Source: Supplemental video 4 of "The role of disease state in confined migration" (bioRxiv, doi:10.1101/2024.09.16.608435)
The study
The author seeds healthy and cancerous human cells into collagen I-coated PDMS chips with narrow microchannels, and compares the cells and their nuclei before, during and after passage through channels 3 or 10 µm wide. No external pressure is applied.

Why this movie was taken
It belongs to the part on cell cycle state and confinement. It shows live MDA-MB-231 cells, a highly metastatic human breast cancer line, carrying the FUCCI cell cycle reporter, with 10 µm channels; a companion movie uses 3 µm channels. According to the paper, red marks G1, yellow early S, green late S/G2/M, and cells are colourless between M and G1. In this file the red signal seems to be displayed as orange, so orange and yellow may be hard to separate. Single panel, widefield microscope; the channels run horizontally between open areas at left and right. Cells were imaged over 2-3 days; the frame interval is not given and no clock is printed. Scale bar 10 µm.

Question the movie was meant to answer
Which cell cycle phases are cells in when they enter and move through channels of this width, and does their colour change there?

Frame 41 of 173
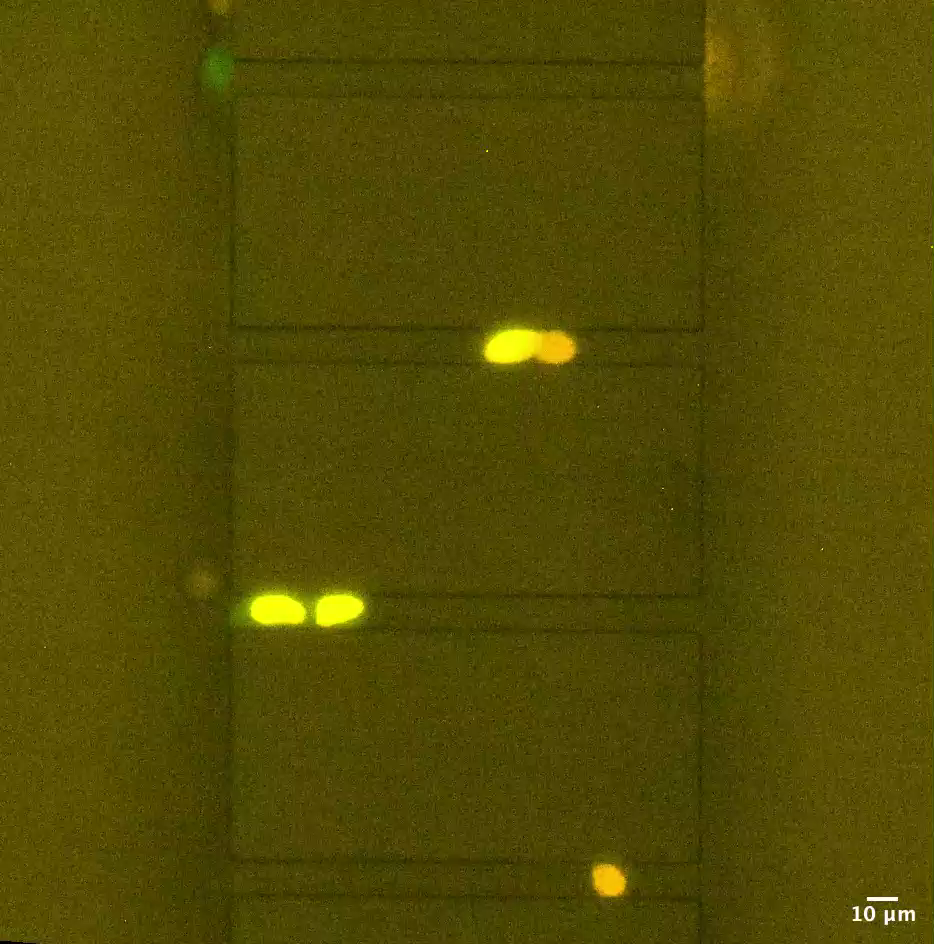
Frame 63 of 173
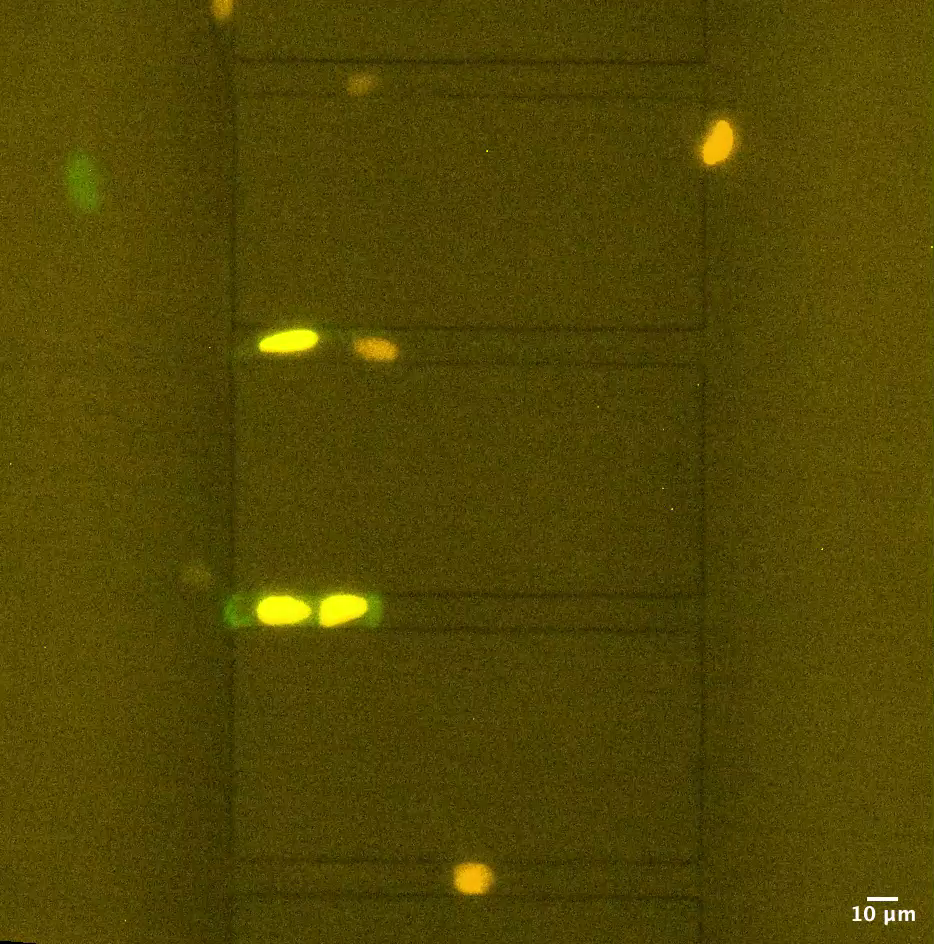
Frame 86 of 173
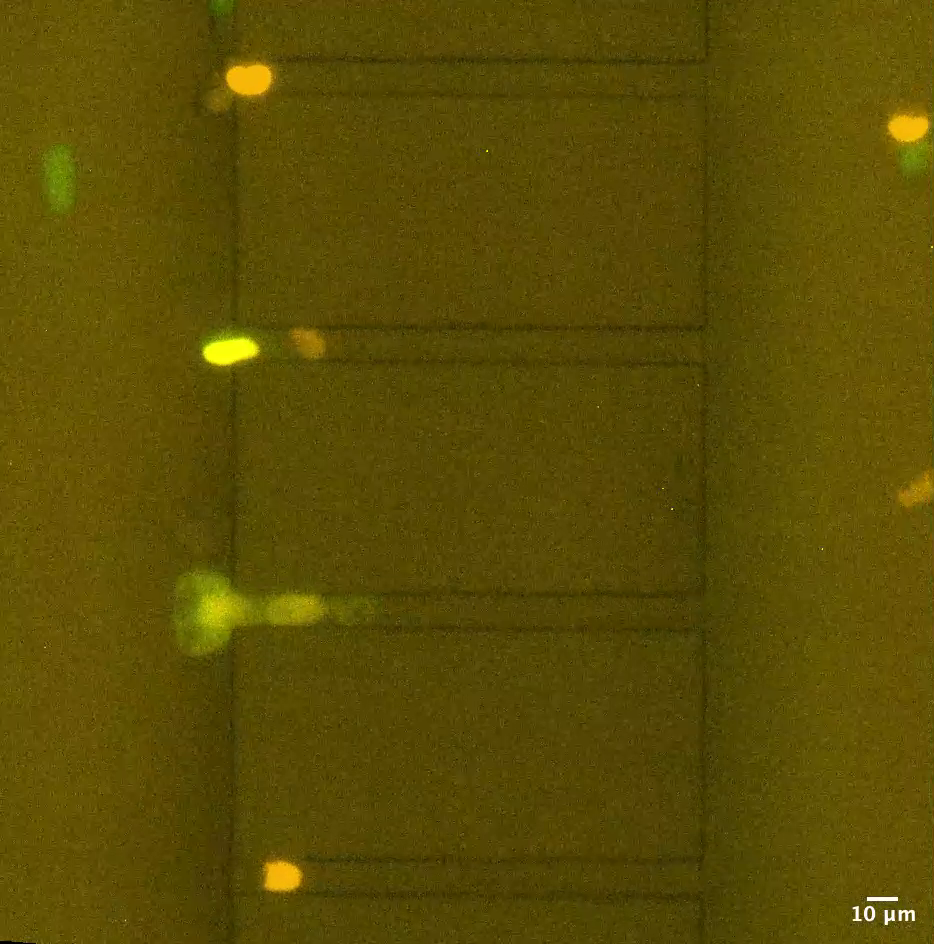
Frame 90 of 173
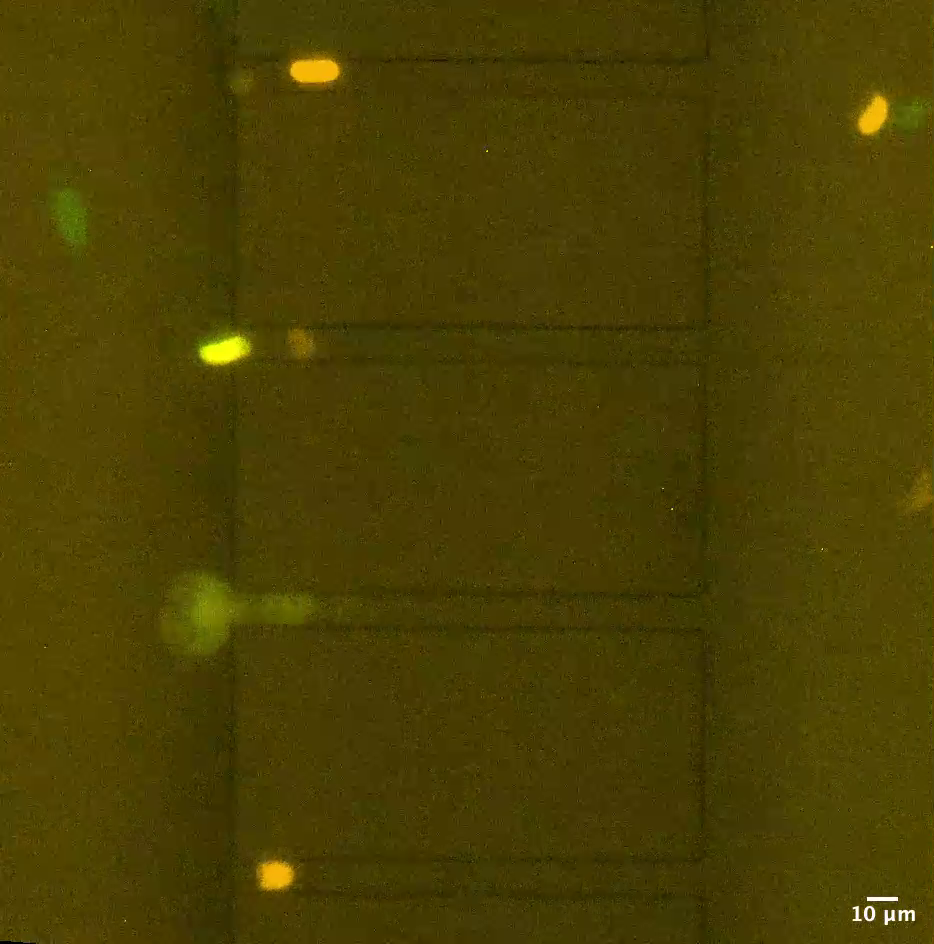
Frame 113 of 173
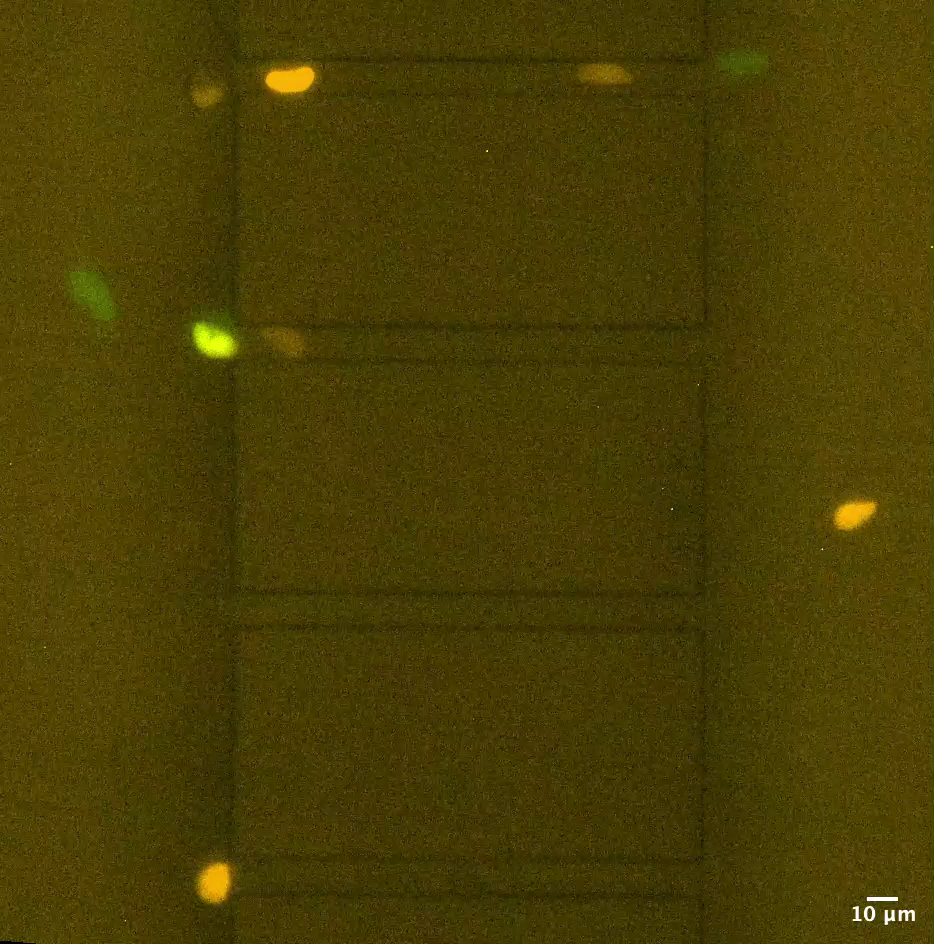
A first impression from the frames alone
Stepwise loss of compartments before death: Geminin fills both cell ends, then the nuclei leak, then the cell balloons out of the mouth. Seen: blunt caps of mainly Geminin signal brighten at both ends of the cell (frames 59-74) while both nuclei are still sharp. The nuclei then blur and both reporters reach a swelling outside the mouth, which becomes nearly spherical by frame 94 with a fading stem in the channel. By frame 99 everything is gone. Inference: the cell loses front-rear polarity and plugs the channel, then nuclear barrier failure and swelling lysis follow, with cytoplasm pushed toward the unconfined side. An alternative is mitotic entry in a binucleate cell: nuclear envelope breakdown, with rounding possible only outside the channel, then prolonged arrest and detachment. The order (Geminin outside the nuclei first, Cdt1 later) is not explained by simple bleaching.

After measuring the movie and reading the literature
A trapped two-nucleus cancer cell swells and disappears
One cancer cell, apparently with two nuclei, slowly lost its nuclear markers first into its own cytoplasm and then altogether while swelling out of a channel mouth, and vanished within one frame interval; slow swelling-type death is the likeliest reading, but it was seen once and no death marker was used.

What cannot be tested comes first. There is no membrane, DNA or death marker, the nuclei are clipped until about frame 77, and this is 1 cell of about 10 seen in channels. It did not repeat in 3 other movies.

The sequence itself is real. A bright, apparently binucleate, double-positive cell sits near the left mouth of the third channel. I separated the colours with pure red and pure green cells in the same field and counted only the 121 unique frames.

Green outside the nuclei is not new at frame 59. A dim green tail is there from the start, and living cells in the companion movie carry one too. What changes from about 59 is that the right end also fills and both ends advance around dark holes. In a fixed box beyond the right nucleus, green rises first and red is clear by 64-67; the red/green ratio then goes from about 0.4 to 0.7, with noise before that. Nuclear green visibly falls from 67, nuclear red by 79. Because red was clipped, 'Geminin leaves the nuclei first' is not shown; it holds only for the caps, where green had a head start.

From 79 the nuclei fade in place while the outside part grows to about 28 x 31 um. Whole-cell red falls from 466k to 126k by frame 96. Green behaves differently: it peaks near 69, drops to 238k by 79, stays flat to 86, then falls to 108k. At 97 nothing is left. Neighbours stay steady, so bleaching or lamp changes do not explain this. The flat green stretch speaks against one simple hole leaking both reporters, and leaves room for normal or abnormal degradation of the red reporter.

Mitosis is a poor fit: both nuclei keep their outlines for about ten unique frames and both reporters are high. Apoptosis by fragmentation, seen in 2 cells of the 3 um movie, looks different. A cell in the nls-eGFP movie wraps a dark body at a mouth and survives, so a ring at the mouth alone is not a sign of death. Swelling-type death is my choice at 0.65. Polarity loss, plugging and a role for confinement are untested.

The paper shows no such event in Fig 7, Fig 8, the stills or the text. Nuclear leakage before death and bipolar blebbing in channels are known, as is swelling before membrane failure. What remains is one clear example, of modest interest.

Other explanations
1. Apoptosis with late swelling or secondary necrosis (0.15): not excluded without a caspase reporter; against, no shrinkage or fragmentation, unlike the 2 cells in a check. 2. Mitotic entry then arrest and detachment (0.10): rounding outside the channel fits; against, both reporters high rather than green-only, two nuclei keep outlines for about ten unique frames while fading, no condensed figures. Widefield, clipped nuclei could hide condensation. 3. Living cell that degrades red, leaks by transient rupture, then detaches (0.08): fits flat green 79-86 and green cytoplasm in living cells; against, sustained swelling and later loss of green while still in place. 4. Focus or display (0.02): walls and neighbours steady; loss is in integrated signal.
Independent questions: two tandem cells rather than one binucleate cell (about 0.25; no membrane marker; synchronous fading and continuous signal between nuclei argue for one). The dark hole at the mouth could be a vacuole, bleb or wrapped unlabelled cell as; the right-hand hole lies inside the channel and is less easily a wrapped cell.

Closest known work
Nearest: PMC10427377 (opened), long confinement gives nuclear rupture and then death. Same: nuclear leakage before death in channels. Differs: HT-1080 and fibroblasts, vertical confinement, mostly caspase-positive apoptosis; lateral confinement spared cells. PMC10802709 (opened): confined cells, including MDA-MB-231, become pill-shaped with blebs at the poles, often at or after nuclear rupture; same end caps and nuclear egress; differs: living cells. PMC11322923 (opened): drug-induced oncosis in triple-negative lines, MDA-MB-231 resistant, no channels. PMC10657445 (opened): swelling activates membrane permeabilisation in regulated necrosis. Left as new: only one slow, swelling-type ending of a binucleate FUCCI cell at a 10 um channel mouth.

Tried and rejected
A check used wrong rows for the channel. Phase-correlation drift correction failed; wall positions used. A check crashed. Thresholded totals lose dim signal and part of the swelling, so a check repeated them with a larger window, no threshold and a post-event background: same trend, but green proved flat from 79 to 86, which corrects my earlier statement that both reporters fall together. Cap ratios in a check dropped (debris, halo). From frame 90 the a check cap box is misplaced in some frames. Channel-2 value at frame 45 is a mis-segmentation. Searches found no match; absence from eight keyword searches is weak evidence.

